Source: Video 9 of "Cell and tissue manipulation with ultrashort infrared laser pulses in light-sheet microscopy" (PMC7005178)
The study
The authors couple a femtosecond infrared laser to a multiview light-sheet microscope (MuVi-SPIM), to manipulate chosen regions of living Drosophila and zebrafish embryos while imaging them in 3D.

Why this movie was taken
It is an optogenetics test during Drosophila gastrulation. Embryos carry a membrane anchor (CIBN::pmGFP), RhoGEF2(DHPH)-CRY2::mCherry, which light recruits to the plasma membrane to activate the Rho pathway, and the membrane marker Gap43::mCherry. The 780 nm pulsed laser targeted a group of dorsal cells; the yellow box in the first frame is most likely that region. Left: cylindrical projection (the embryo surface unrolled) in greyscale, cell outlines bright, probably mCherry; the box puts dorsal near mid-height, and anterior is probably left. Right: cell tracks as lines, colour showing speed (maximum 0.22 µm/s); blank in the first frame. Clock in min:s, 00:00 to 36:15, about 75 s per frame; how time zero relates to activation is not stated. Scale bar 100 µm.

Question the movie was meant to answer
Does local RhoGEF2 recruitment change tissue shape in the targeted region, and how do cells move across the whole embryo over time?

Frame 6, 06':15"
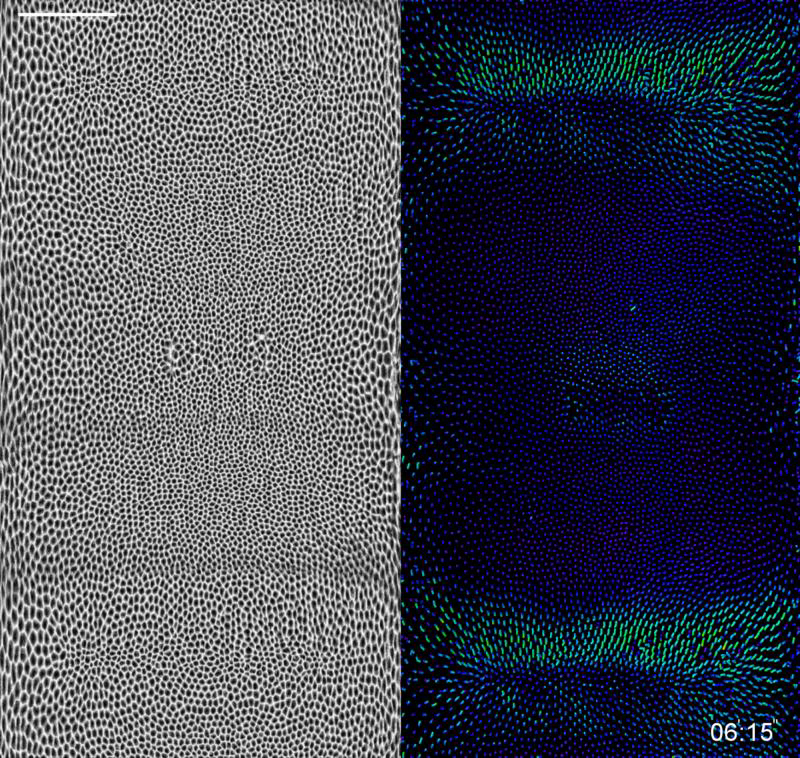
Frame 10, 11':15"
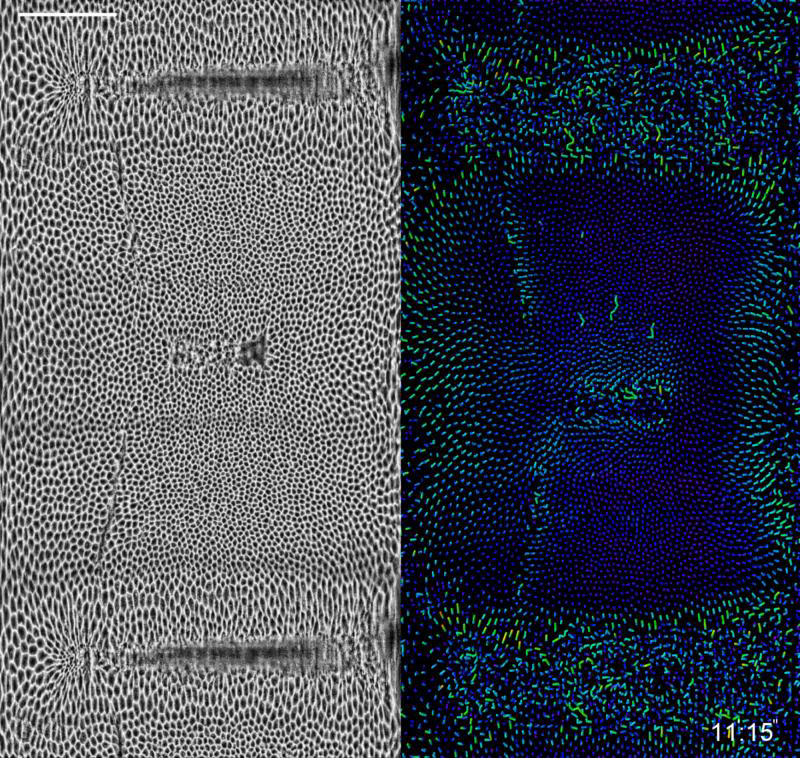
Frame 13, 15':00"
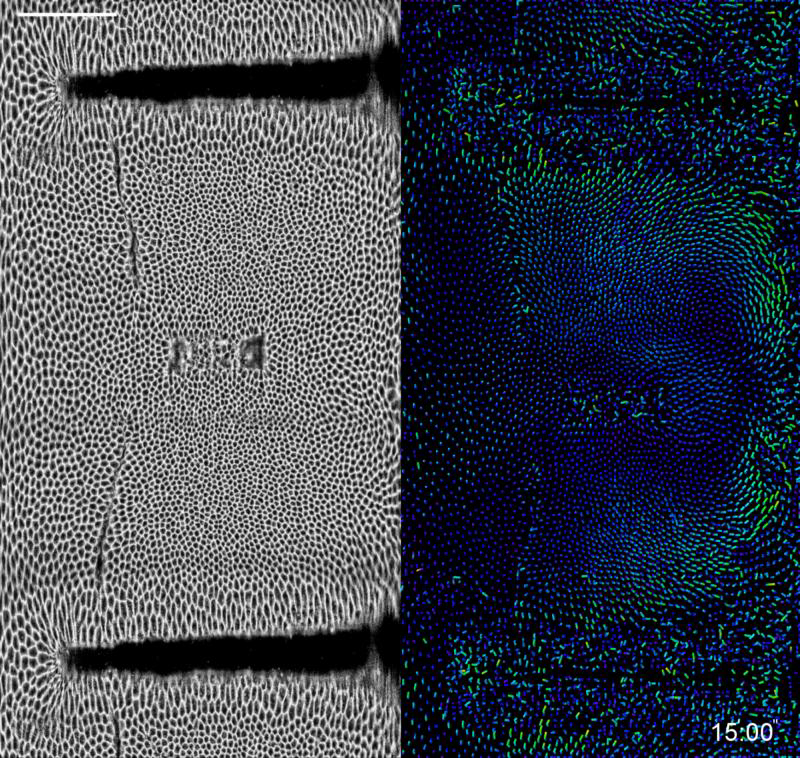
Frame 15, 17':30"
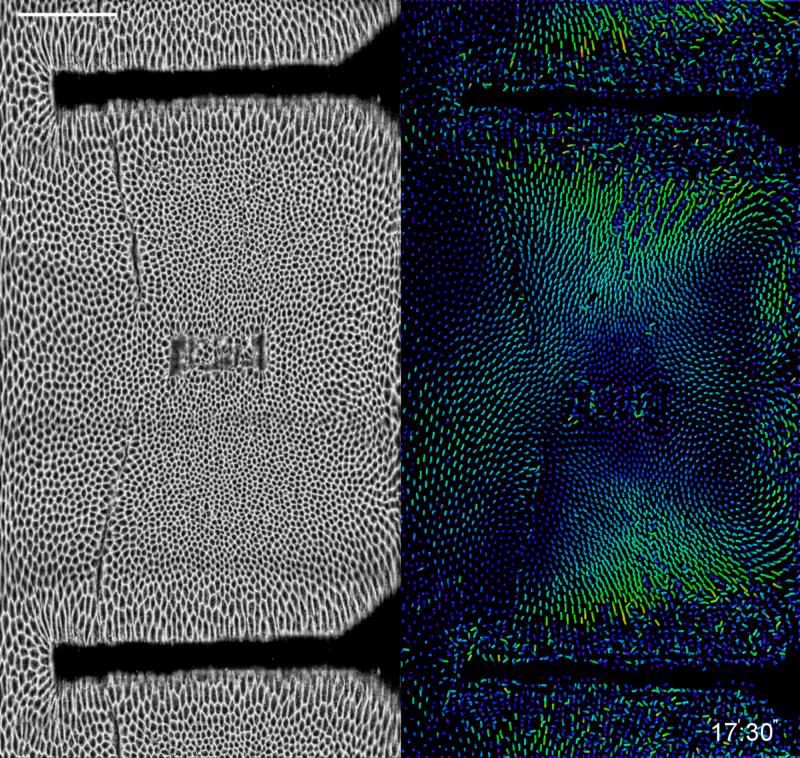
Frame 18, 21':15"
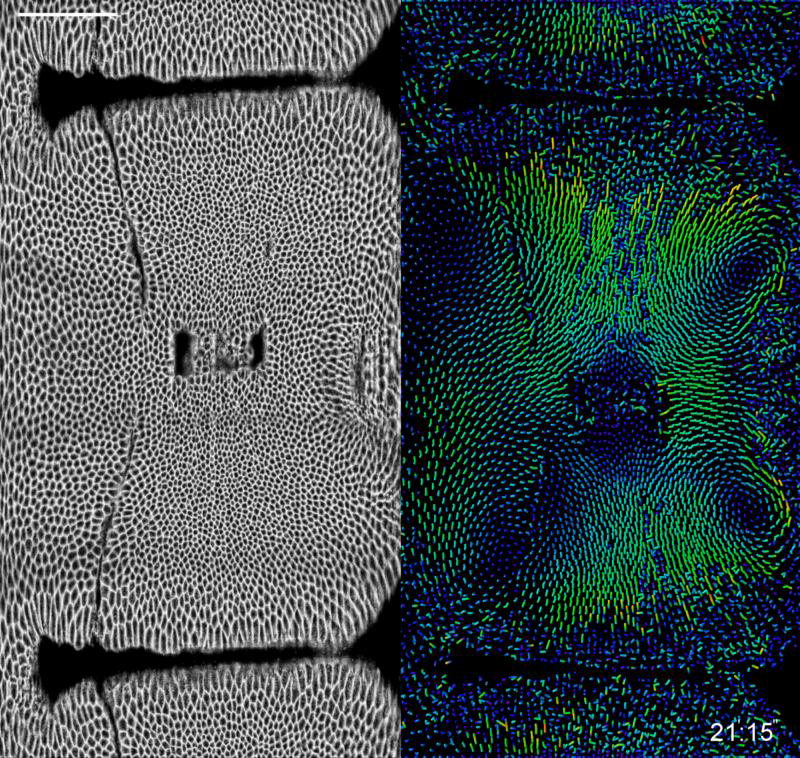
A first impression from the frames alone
The patch responds first and most strongly at its two ends, and the same ends later become slits. Seen: the first bright membrane spots (05:00-06:15) lie near the two ends of the box. The same ends darken intermittently from 10:00 and are black slits by 20:00-21:15, while the centre stays at the surface as crumpled membrane. The long sides, parallel to the body axis, do not form comparable slits. Inference: a uniformly contracting patch need not indent at its ends. Possible causes are extra laser dose where scan lines turn around, stress concentration where active tissue meets passive tissue under axial compression, or the positions of the endogenous dorsal folds. The bright spots precede the axial flow, so compression alone is unlikely to explain the ends-first start.

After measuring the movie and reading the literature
Light-activated patch changes first at its two ends
In the one fly embryo filmed, a long rectangle of back cells made to contract by light changed first at its front and rear ends, which later became dark slits, but those ends lie near where the embryo's own back folds form, so the cause cannot be settled.

The tests that would settle the cause cannot be run: one embryo, one patch, no moved or rotated box, no recruitment map, no scan log. What follows is what is seen in 2 of 2 ends of 1 of 1 patch.

A strip of dorsal cells was made contractile by recruiting RhoGEF2. Its short ends changed first. At 05:00 and 06:15 both end windows were brighter than every matched window elsewhere on the embryo, the posterior end only narrowly, while no inner window beat that maximum. By 07:30 the middle had changed too, so the lead is 2.5-4 min. Darkening was then posterior-first (10:00), with the anterior from 12:30. At 21-25 min the ends were black slits, up to 0.72 black, against at most 0.10 in the centre and 0.15 along the long sides. The ventral furrow shows the same bright-then-dark order, so this probably is how sinking looks in the projection. One correction: the paper's sagittal section shows the middle sunk as well, and the posterior end deepest.

The first reader doubted that a uniform patch would indent at its ends. That premise is weak: in a supported sheet, bending should be greatest where active tissue meets passive tissue (inference). The early signal precedes sustained axial convergence, which appears from frames 15-16. The black slits do not: they open as that convergence begins, so compression probably helps to form them.

Extra dose at scan turn-arounds is not supported by Movie 6, where recruitment has no end excess, but that is another construct and embryo. Natural folds are the stronger rival. In one embryo without optogenetics, dorsal folds lie about 41 and 125 um behind the cephalic furrow; the slits here lie at about 40 and 108 um. Natural folds come late there, whereas the end signal here precedes the ventral-furrow sign. Primed tissue at those sites remains possible, and from about 26 min the slits extend beyond the patch like natural folds.

Cell areas did not show end-first constriction; they seemed larger at the ends, in a measurement spoiled by lost outlines.

The paper says only that the tissue furrowed and the furrow disappeared, and its Fig 6b shows the uneven depth without comment. The nearest paper opened, PMC6006163, shows that rectangle shape steers constriction; PMC7717907 notes uneven depth in passing. Ends-first change was not found in the passages read, and their images were not viewable. This is a modest new case of a known kind; its mechanism is open.

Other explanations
1. Endogenous dorsal-fold sites are more responsive or cause the ends (0.30). For: in Movie 4 (no optogenetics, n=1) the cephalic furrow is at x155, dorsal folds at x196 and x279-282, about 41 and 125 um behind it; here the slits are about 40 and 108 um behind it at frame 20, furrow position read by hand. Against: in Movie 4 folds appear late, at about 12-18 min and after ventral furrow closure begins, while the end signal here precedes the ventral-furrow sign. Priming plus Rho is not excluded. 
2. Extra dose at scan turn-arounds (0.12). For: signal within about a cell of the box ends; scan path and blanking unreported. Against: Movie 6 recruitment (n=1, dOCRL) shows no end excess; contrast ratio frame 4/frame 1 across the zone 1.18, 1.37, 1.24, 1.28, 1.18, 1.17, 1.19, 1.07. But it is uneven (one inner bin is highest), and is another construct, box and embryo, so it does not test this patch. 
3. Projection, contrast or surface debris (0.10). For: thin-shell projection, flicker, vertical striping; a bright speck at the posterior box end in Fig 6a-b; posterior excess only just beats null. Against: slits last many frames and Fig 6b shows real steps. 
4. Axial compression alone (0.05). For: slits blacken in frames 16-18 as flow converges. Against: ends brighten about 10 min earlier; but small shifts of 1-2 px occur in frames 2-3, so it is not fully excluded. Remainder about 0.03.

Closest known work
Nearest: PMC6006163 (opened, passages and geometry section): same RhoGEF2-CRY2/CIBN/Gap43 system, dorsal rectangles of several aspect ratios; cells constrict across the short axis, because shrinking the long axis moves endpoints further; boundary cells are stretched. Left as new: ends-first change and end slits, not found in the passages read; its images could not be viewed, so they may show it. PMC7717907 (opened, passages): another Rho1 tool; methods mention 'non uniform depth of deformations along the anterior-posterior axis' of the activated region; ends not singled out in passages read. PMC9474505 (opened, passages): OptoShroom3 in MDCK, largest displacement next to the stimulated border; in-plane. PMC11520961 (opened, passages): vertex model of filled versus ring contractile patterns with growth. PMC12527948 and PMC12527943 (abstract openings only): cephalic furrow and tissue-collision stress; no light patch seen in the openings.

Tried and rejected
Watershed cell areas along the box: end bins rose to 59-70 px against about 46-61 px in inner bins in frames 6-7, the opposite of end-first constriction if taken at face value; outlines merge there, so not usable either way. Raw >220 pixel fraction gave only a weak end excess. First null used unmatched windows, replaced by matched windows. First ventral-furrow bands missed the furrow, corrected in a check. First displacement run failed with a software error, redone in a check. Movie 8 was too early and striped to show dorsal folds. Movie 7 was not opened. Fig 6b depths are by eye and relative only, because its scale bar looks inconsistent with normal embryo length.

